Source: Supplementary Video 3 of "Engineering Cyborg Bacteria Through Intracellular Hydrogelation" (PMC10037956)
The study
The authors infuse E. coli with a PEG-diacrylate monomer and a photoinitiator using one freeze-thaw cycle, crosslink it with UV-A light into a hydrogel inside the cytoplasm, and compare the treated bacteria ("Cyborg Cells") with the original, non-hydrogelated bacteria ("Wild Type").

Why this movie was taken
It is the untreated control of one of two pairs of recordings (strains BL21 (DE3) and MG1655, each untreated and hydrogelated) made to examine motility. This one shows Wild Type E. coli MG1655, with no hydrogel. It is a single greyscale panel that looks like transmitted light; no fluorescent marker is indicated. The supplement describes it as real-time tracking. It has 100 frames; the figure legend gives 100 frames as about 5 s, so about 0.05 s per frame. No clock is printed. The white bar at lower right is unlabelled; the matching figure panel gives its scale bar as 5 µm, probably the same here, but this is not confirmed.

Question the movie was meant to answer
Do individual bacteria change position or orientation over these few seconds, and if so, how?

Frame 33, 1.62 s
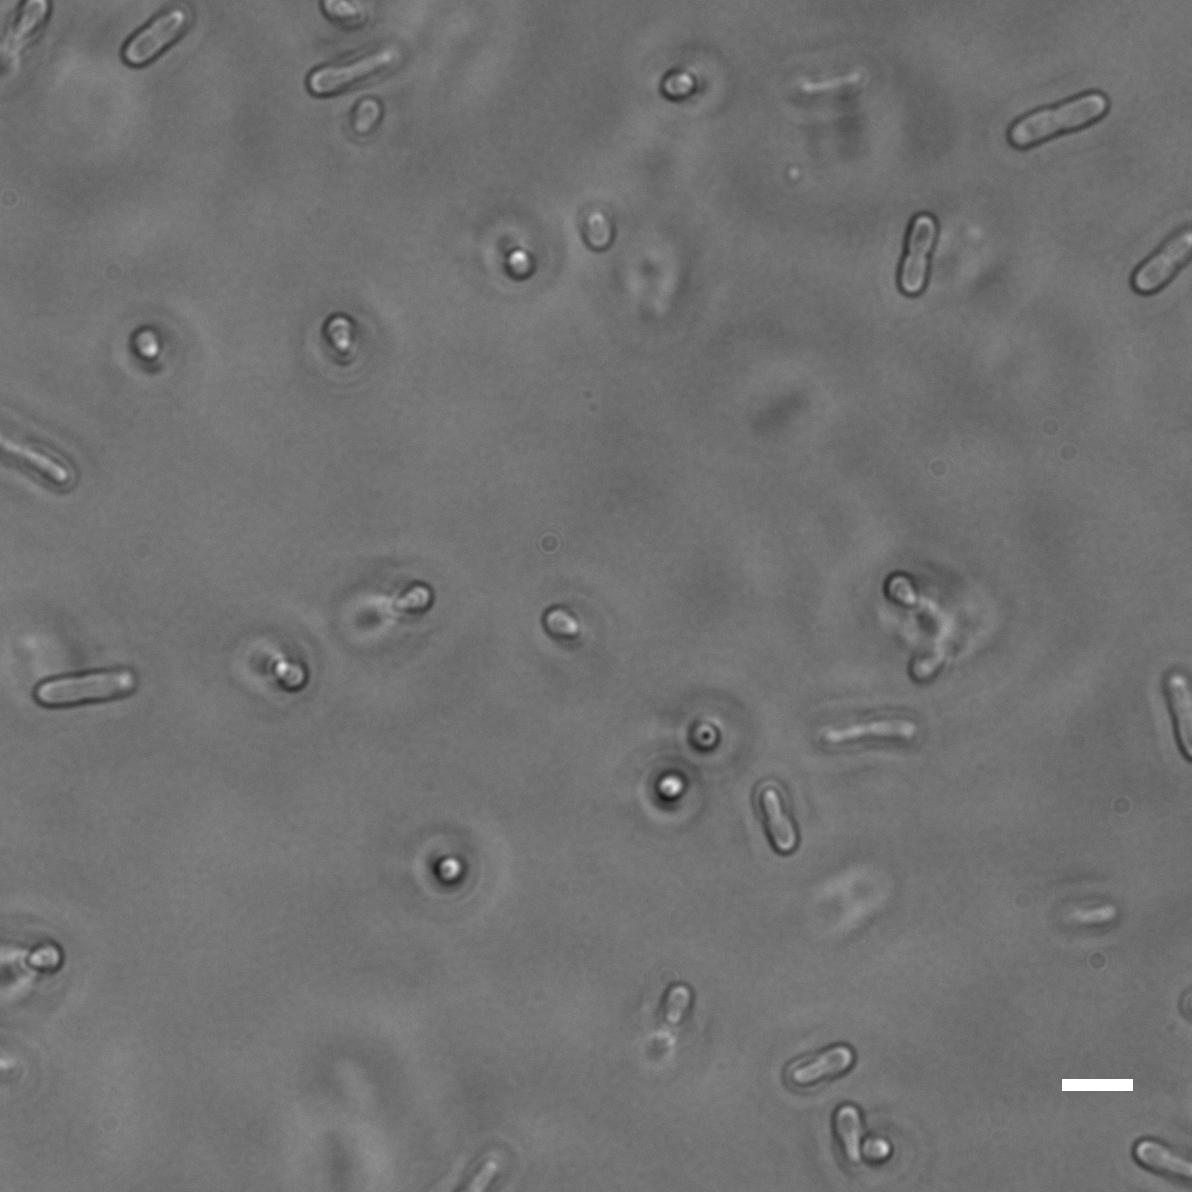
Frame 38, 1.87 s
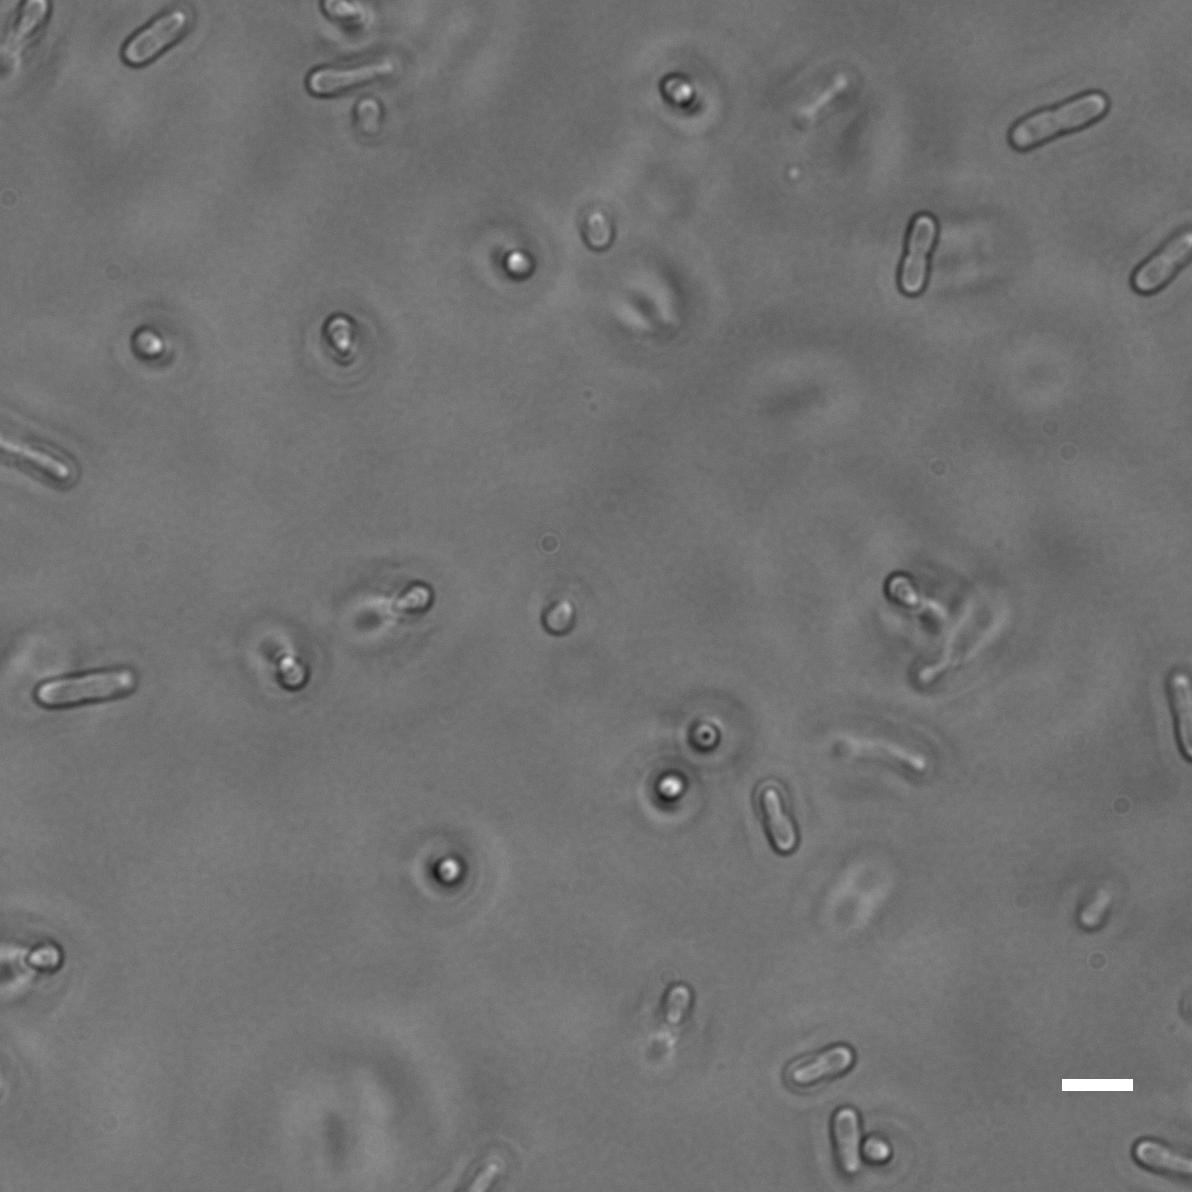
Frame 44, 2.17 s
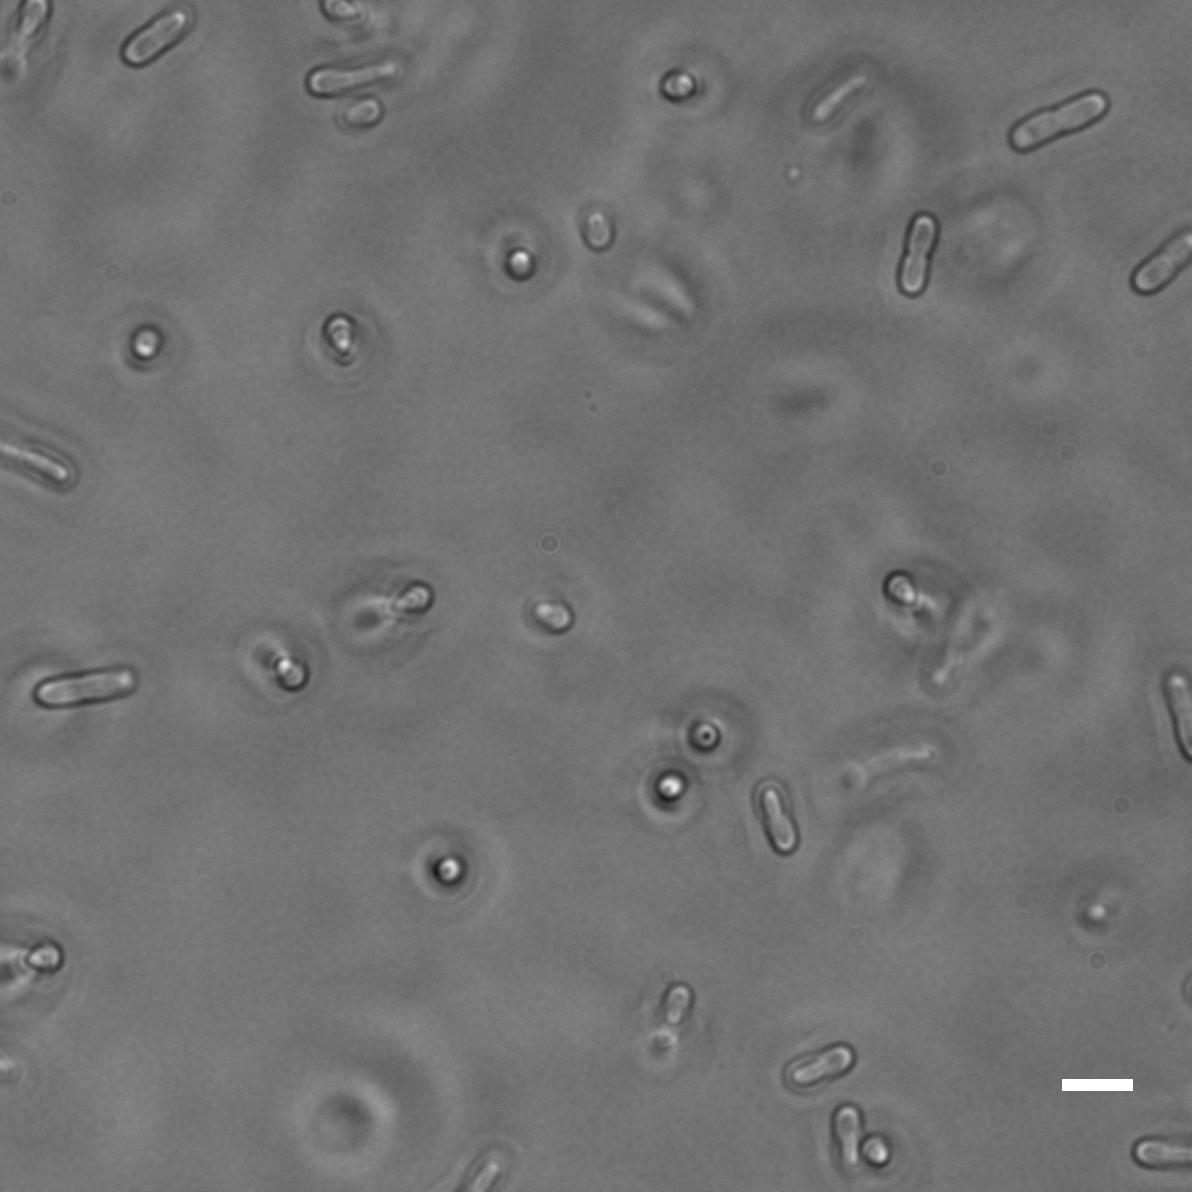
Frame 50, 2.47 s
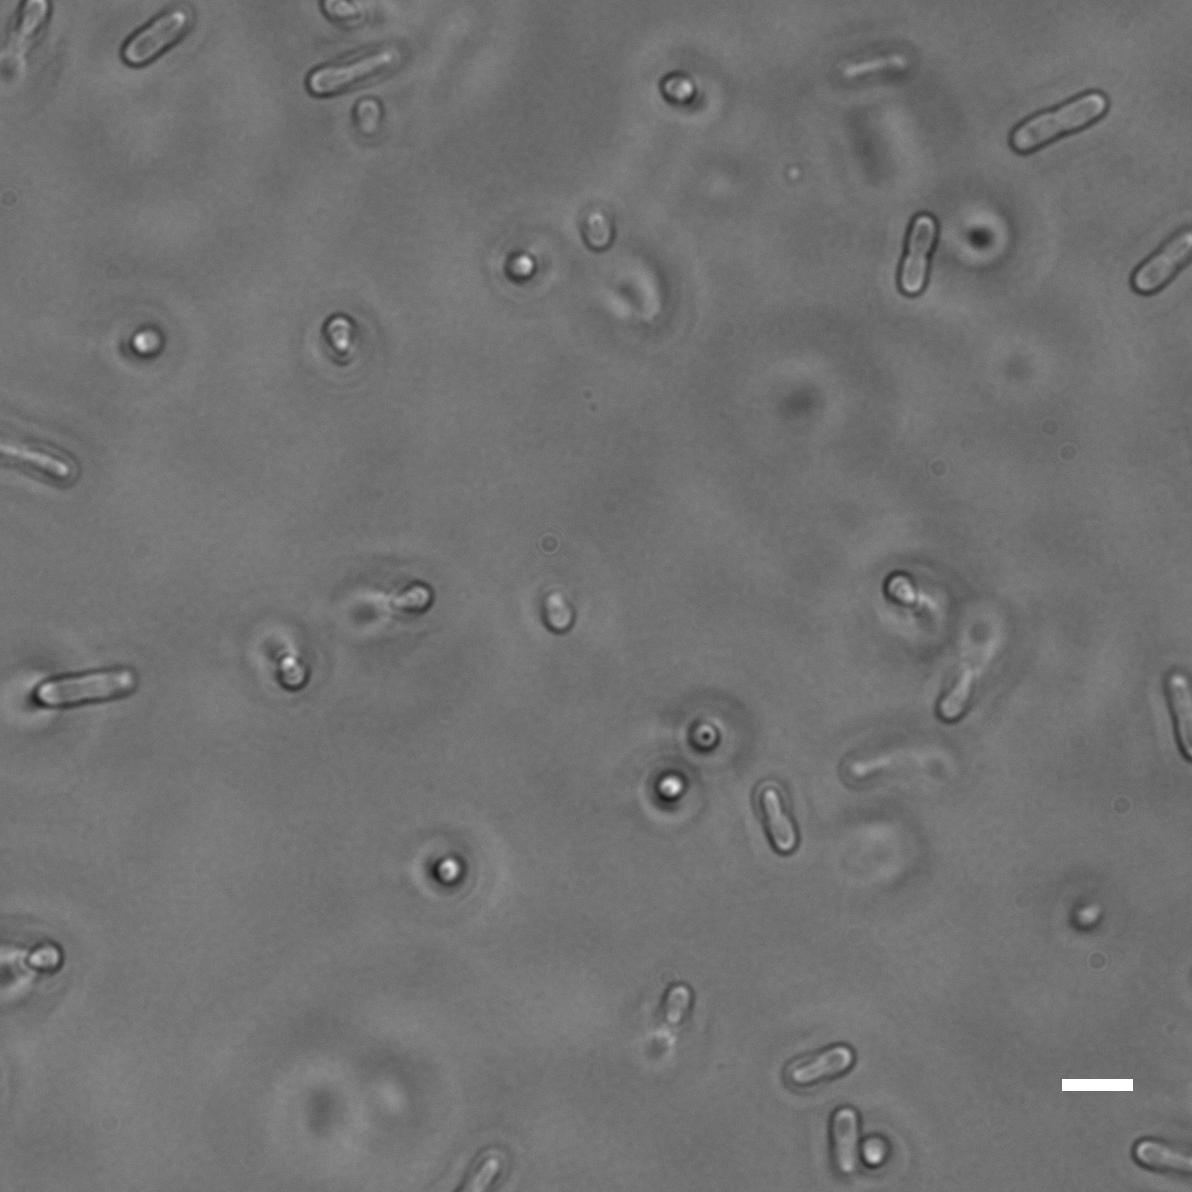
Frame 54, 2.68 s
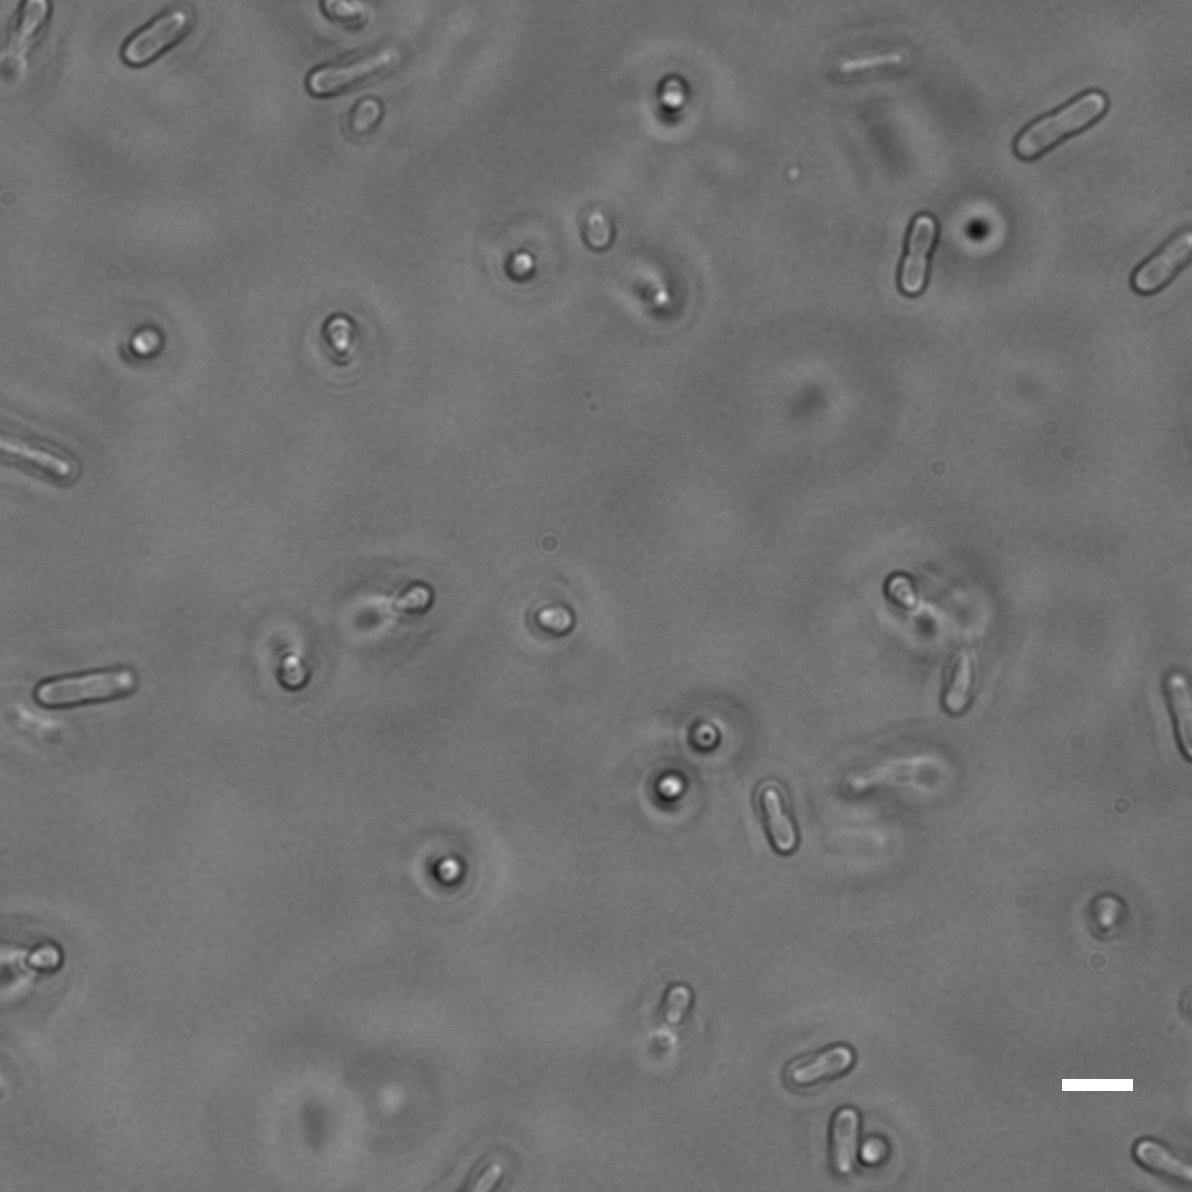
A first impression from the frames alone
A rod lands in two steps: pole first, then about 1.4 s later along its length, with reversible lift-off. Seen: one pole becomes sharp and stops moving at about 2.27 s while the rest stays blurred. The far end comes into focus between about 3.2 and 3.7 s, and that end softens again near 4.55 s. Inference: one polar bond forms, the body searches by thermal tilting, and weaker lateral contacts then hold it down reversibly. The same field holds cells that look frozen at each stage (upright, tilted, pivoting, flat), so this event may link them into one attachment sequence. Gravity or near-wall diffusion could also lay the cell down without new bonds.

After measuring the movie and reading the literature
A settling bacterium touches, keeps jiggling, then locks
In one event, a long E. coli cell comes down with one end first but that end keeps jiggling for about 1.3 s, and only around the moment the far end finishes coming down does the cell lock at one off-centre spot about which it swivels.

What cannot be tested comes first: this is one event in one of four movies, height is known only from focus, and nothing in the files identifies a bond or molecule.

The first reader saw a long rod settle in two steps: one end sticks at 2.27 s, the cell searches by tilting, then lies down and is held along its length. The visible choreography is real, but the sticking time is not.

The lower end becomes sharp at frame 46 while the upper part stays blurred; the upper part sharpens between frames 63 and 74; the far half softens again near frames 90-95. Stage shift is at most 0.2 px, no frames are spliced, and stuck neighbours keep position and focus.

The first reader's own refutation test decides the interpretation. The lower end moves 0.53 µm per frame before 2.27 s and 0.32 µm per frame for the next 26 frames: slower, but not held. Then it drops tenfold, to 0.03 µm, at frames 72-74, about 3.6 s. From then on the angle swings through about 16° while one point about 0.9 µm inside the end cap stays within 0.03 µm. So a firm, off-pole hold appears about 1.3 s after the end first comes into focus.

Several measurements limit this. The far half reaches full focus only at frame 74, together with the lock, so I cannot say that the cell lay flat first; I withdraw that order. The slowing near 2.27 s gains 8.7 log units, so a loose tether caught then and tightened later remains the main rival. Before the lock the rod rotates too little to test for a pivot. The later softening of the far half needs no weak lateral bonds, since a rod held at one spot has a free end that can lift.

No complete landing with a lock was found in the three other movies, but the automated search also missed the known event, so this says little. One hydrogelated MG1655 cell comes down, keeps moving and leaves; that is one cell, not a comparison.

The paper uses these movies only to say that motility is similar, and Fig 1I circles a different cell. Its Methods let cells settle for 20 minutes. The nearest opened paper already shows E. coli touching with one pole and then settling; others describe mobile adhesion before fixation and stronger adhesion near one pole. What is left is a well-timed single example of a known kind.

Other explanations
1) First reader's sequence: firm polar bond at 2.27 s, tilt search, weak lateral bonds (about 7%). For: pole sharp first. Against: no arrest at 2.27 s.
2) Loose tether near 2.27 s (flagellum, pilus or polymer), later shortened or joined by a second contact at 3.6 s (about 27%). For: slowing from 0.53 to 0.32 µm, confined wandering, known 'mobile then fixed' adhesion, pole-first landing. Against: wall drag and better focus also reduce steps; no tether is visible. This rival keeps a weak form of the first reader's idea and is not excluded.
3) Focus drift or stage motion (<1%): neighbours keep focus and position.
4) Held by neighbouring cells, not glass (about 5%): an attached cell lies at upper left and another passes close from frame 82; the lock precedes that approach and the fixed point is in the lower half.

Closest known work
NEAREST: PMC4944170 (opened), Gu 2016: most E. coli on narrow PDMS lines touch with one pole, spin, then settle; flagella implicated. Same: species, pole first, then lying down. Differs: motor-driven spinning; here no regular rotation was seen.
PMC5491521 (opened), Sjollema 2017: multiple reversible tethers, and the earlier concept of 'mobile adhesion' over micrometres before immobilisation at a fixed site. Same: mobile-to-fixed change. Differs: cocci, no orientation.
PMC5856753 (opened), Duvernoy 2018: E. coli MG1655-derived cells adhere more strongly near the old pole. Same: off-centre anchoring. Differs: growing cells under agarose.
PMC7838935 and PMC4256016: abstracts only.
LEFT AS NEW: only the frame-by-frame timing of one event and the off-pole position of its fixed point.

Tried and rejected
My earlier claim that the rod lies flat before it is fixed: withdrawn, because the far half reaches full focus only at frame 74, with the lock. Bright-spot tracking was quantised, replaced by half-ring and cap registration. Misplaced controls redone. Cap rotation is uninformative on a round cap. Septum hinge: basal and distal angles correlate only moderately (r = 0.56, with one distal outlier), so bending is neither shown nor excluded. Cyborg lander segmentation contained jumps (median step 0.49 µm, rms 2.05), used only qualitatively. Automated lock searches gave mostly passers-by and missed the known event.

